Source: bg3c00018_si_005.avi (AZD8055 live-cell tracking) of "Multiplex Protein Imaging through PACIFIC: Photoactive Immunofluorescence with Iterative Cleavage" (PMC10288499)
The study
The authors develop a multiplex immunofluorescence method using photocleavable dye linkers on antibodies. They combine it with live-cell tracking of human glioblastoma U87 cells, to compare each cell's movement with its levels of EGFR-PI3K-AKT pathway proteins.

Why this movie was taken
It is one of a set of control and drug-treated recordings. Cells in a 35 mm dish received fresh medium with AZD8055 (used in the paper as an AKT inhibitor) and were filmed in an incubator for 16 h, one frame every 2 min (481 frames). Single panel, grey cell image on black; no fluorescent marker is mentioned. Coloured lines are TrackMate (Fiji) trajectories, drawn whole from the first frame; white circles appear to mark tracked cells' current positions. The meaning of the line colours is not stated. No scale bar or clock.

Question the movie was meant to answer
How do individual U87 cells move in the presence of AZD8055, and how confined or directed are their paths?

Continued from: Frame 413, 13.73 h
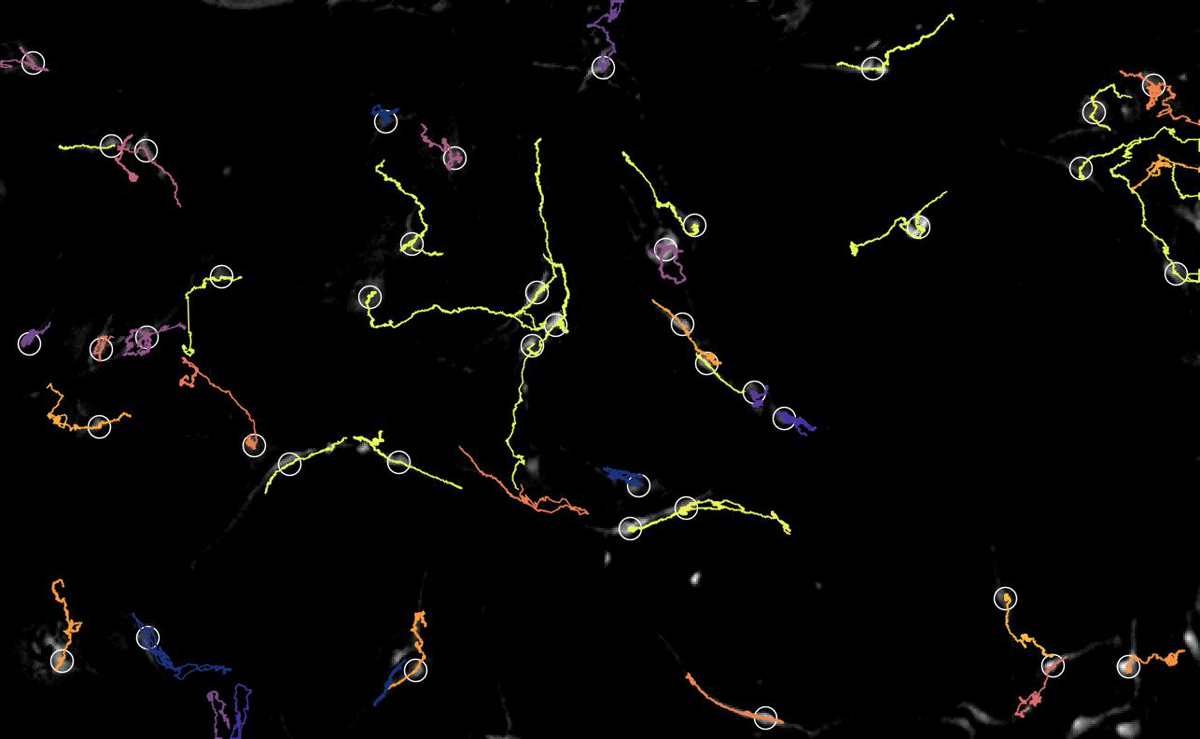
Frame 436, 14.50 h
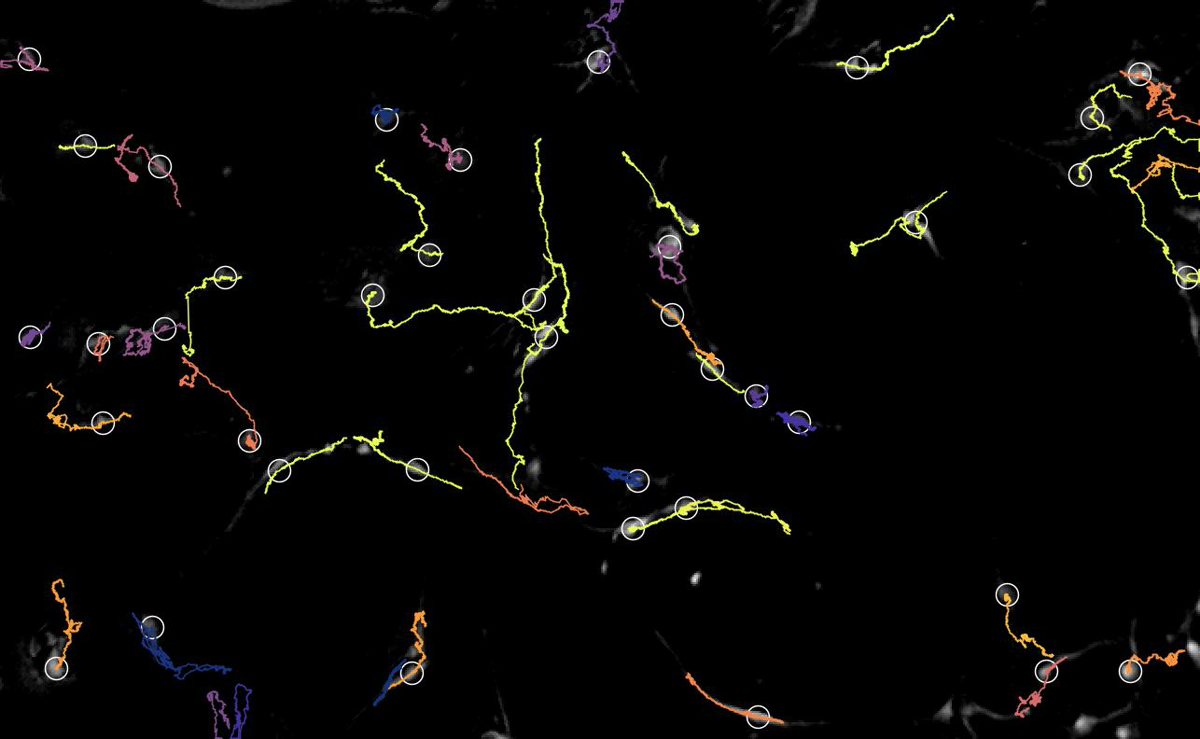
Several close neighbours now move apart, each cell apparently committing to its own front. In the upper pair, formed by the cleft at 13.17 h, the cells crawl steadily in opposite directions and widen their gap by nearly two body widths, as daughters recovering from division would. The close pair below the centre also keeps separating. The bright patch between its members stays put, so it is not being pulled along by either cell; shed material or an untracked cell remains possible.

The isolated cell, compact and bright until about 14.1 h, stretches from 14.17 h as a bright process grows out on one side by 14.50 h with little movement of the tracked body. A daughter pulling away after rounding could look like this, and so could a new front; no second body is distinct yet.

A long-confined cell lower down leaves its knot and moves almost one body width toward open substrate, while its neighbour shifts briefly and returns. Confinement was therefore a reversible state. One tracked position among the clustered central neighbours vanishes by 13.87 h while bright cell material remains, favouring tracking loss over death.

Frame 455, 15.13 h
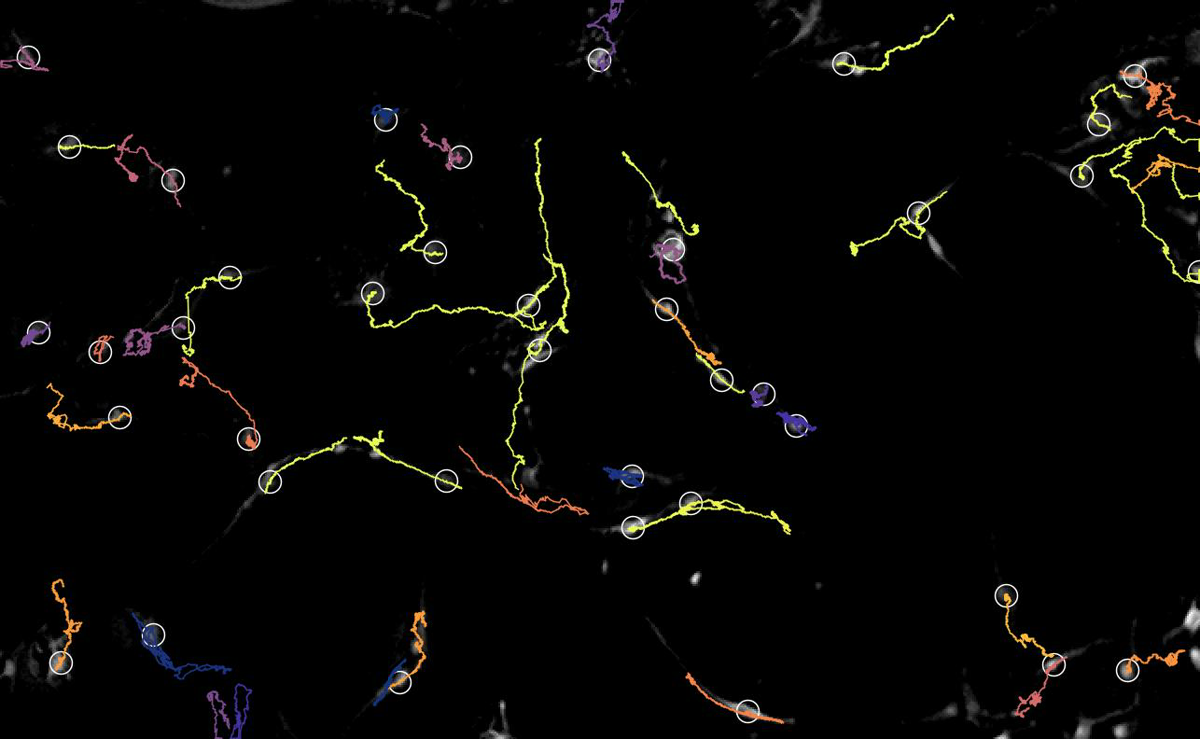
The cells separating below the centre no longer do so equally. The partner crawls outward at a steady pace for over one body width. The member with the long process slows and stalls after about 14.9 h with that process still stretched ahead, so an extended front is not enough; rear release or contractile pull is probably limiting. The bright patch between them still stays put.

In the cell leaving its knot, elongation precedes the shift: a faint oblique process appears by 14.80 h, and the tracked position, briefly lost, reappears farther forward and then barely moves. Part of this step may be detection shifting along a stretched cell.

The isolated cell's side process now carries a bright, spindle-shaped body that moves one way while the tracked body edges the other. Coming after the compact phase, this fits two daughters separating on a thinning bridge better than cytoplasm flowing into an arm, though its cleft was not sharp. Two central neighbours also separate by about a third of a width, hinting that their clustering may be loosening.

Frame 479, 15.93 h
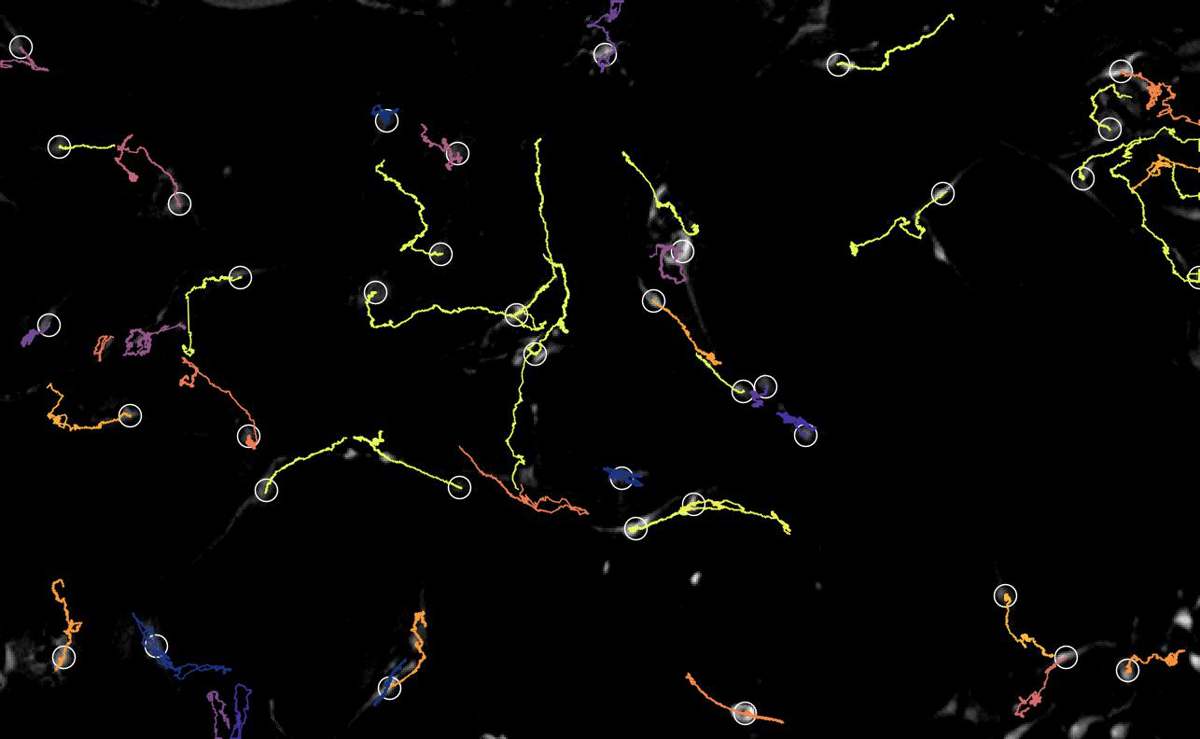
A cell near the lower edge probably enters mitosis. It withdraws its long process by about 15.4 h and from about 15.6 h is a bright, smooth disc, with little displacement. Simple actomyosin retraction remains possible, but cells that rounded this smoothly earlier in the recording went on to split.

Steady crawling continues elsewhere. The isolated cell creeps over one body width along its heading, while the bright body on its former side process first shifts about half a width the other way and then holds still, the link between them thinning. Two presumed daughters taking opposite headings would do this.

Beyond the central group, a pair keeps separating: one member advances about a width toward a neighbour, then almost stops close to it after 15.8 h, consistent with contact inhibition but without resolved contact. A bright cell above sharpens a long, thin process, yet its body barely follows.

The central neighbours shift sideways without widening their gap, weakening the hint of dispersal. Motility thus persists to the end, but its dependence on AZD8055 cannot be read from this recording alone.

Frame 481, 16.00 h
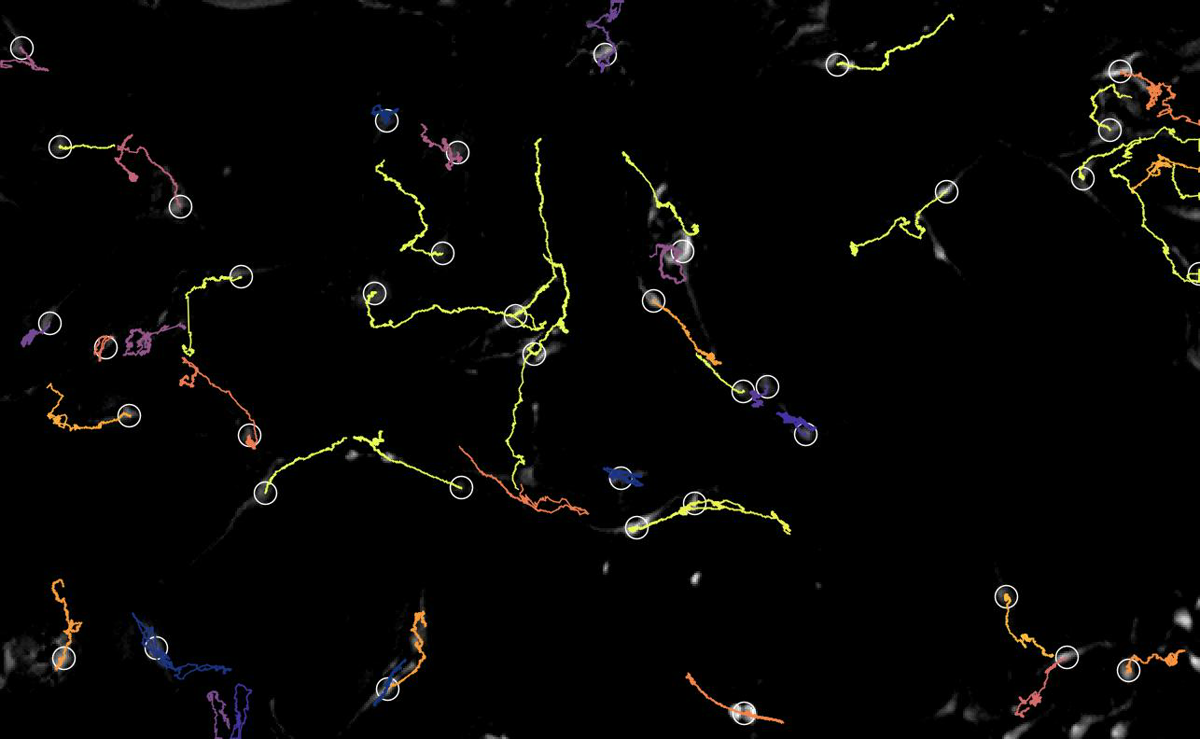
The rounded cell near the lower edge begins to divide in the last four minutes. Still a single smooth disc at 15.93 h, it shows a dark band at 15.97 h and two bright lobes by 16.00 h, the same abrupt change that opened the earlier divisions. This favours mitotic rounding over simple retraction, although the recording ends before the lobes part.

Other cells change little, as expected when crawling a body width takes tens of minutes or more. The isolated cell edges a little farther along its heading, and the cell with the long process shifts slightly toward it, so its stall may be easing, though the step is close to tracking jitter. A tracked position reappears on a short, knotted path where a dim body was already faintly visible, so this is re-detection of a confined cell.

Over 16 h, U87 cells in this medium kept building, losing and replacing fronts, many switched between confined and directed movement, and several rounded and split. Whether AZD8055 changed those switches needs the control.

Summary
U87 cells crawl by coupling actin-driven protrusion to adhesion, contraction and rear release; those processes are inferred here from shape and movement. Fronts formed, failed and were replaced throughout the 16 h. The central cell shifted over a body width by 0.5 h, stalled until about 1.9 h, went back to its starting point by 3.00 h, and by 12.90 h lay several body widths away. Many cells also rounded, split and parted. The cell below the centre rounded by 5.9 h, was cleft at 6.77 h and was tracked as two from 8.1 h; one presumed daughter lost its rear arm at about 10.7–10.9 h, crawled to the central neighbours by 12.67 h and stopped. Similar clefts followed rounding near 3.4, 7.57, 8.83, 8.87, 10.17 and 10.90 h, and began at 15.97 h. Less certain ones came near 7.2, 12.1, 13.17 and 14.2 h. The crowded group loosened from about 10.2 h. Some cells reversed repeatedly or scarcely left their starting points, and crawling continued to the end.

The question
The movie answers this partly. In AZD8055-containing medium, cells range from nearly stationary to strongly directed. Among cells tracked almost throughout, net displacement ran from about 0.4 to 8 tracking-circle diameters, and straightness (net over path length) from 0.06 to 0.85. The cell above the centre advances steadily between 0.00 and 9.30 h, whereas a confined cell below and to one side of the centre ends within a body width of its start. Others switch: one is still at its starting point at 5.17 h, has left by 9.30 h and is farther along at 16.00 h. In one control recording of the series, the median hourly shift was smaller (0.20 against 0.35 circle diameters). If the circles stand for the same real size, this single comparison gives no sign of slowing, but one dish each cannot establish a drug effect. Without a scale, exact speeds cannot be given; lost or doubled tracks limit persistence estimates.

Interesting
1. Mitosis continues under the inhibitor: about eight cells round and are cleft, the last only beginning to, and up to four more split less clearly. In breast cancer cells AZD8055 abolished AKT Ser473 phosphorylation within 15 minutes (PMC3978713), so these divisions may be of cells already past G1, or the G1 brake may be weak in U87, which lacks CDKN2A (PMC5902688). Rounding and clefts are fairly certain, the cell-cycle explanation is not. Use FUCCI and histone reporters, and compare division rates with control.

2. Presumed daughters usually leave in opposite directions. Below the centre, the cell cleft at 10.17 h gives two cells that are clearly apart by 12.90 h and far apart at 16.00 h; a lower-corner pair parts within an hour of its split. Daughters may inherit opposed polarity along the division axis, or repel each other. Separation is certain; kinship rests on shape. Image membrane, midbody and Rac activity.

3. One cell near the lower edge retraces its path, lying at opposite ends at 5.17 and 9.30 h and between them by 12.90 h. Deposited matrix or a substrate feature may guide it. The retracing is clear, the guidance is speculative. Stain fibronectin trails, or use uniform and micropatterned substrates.

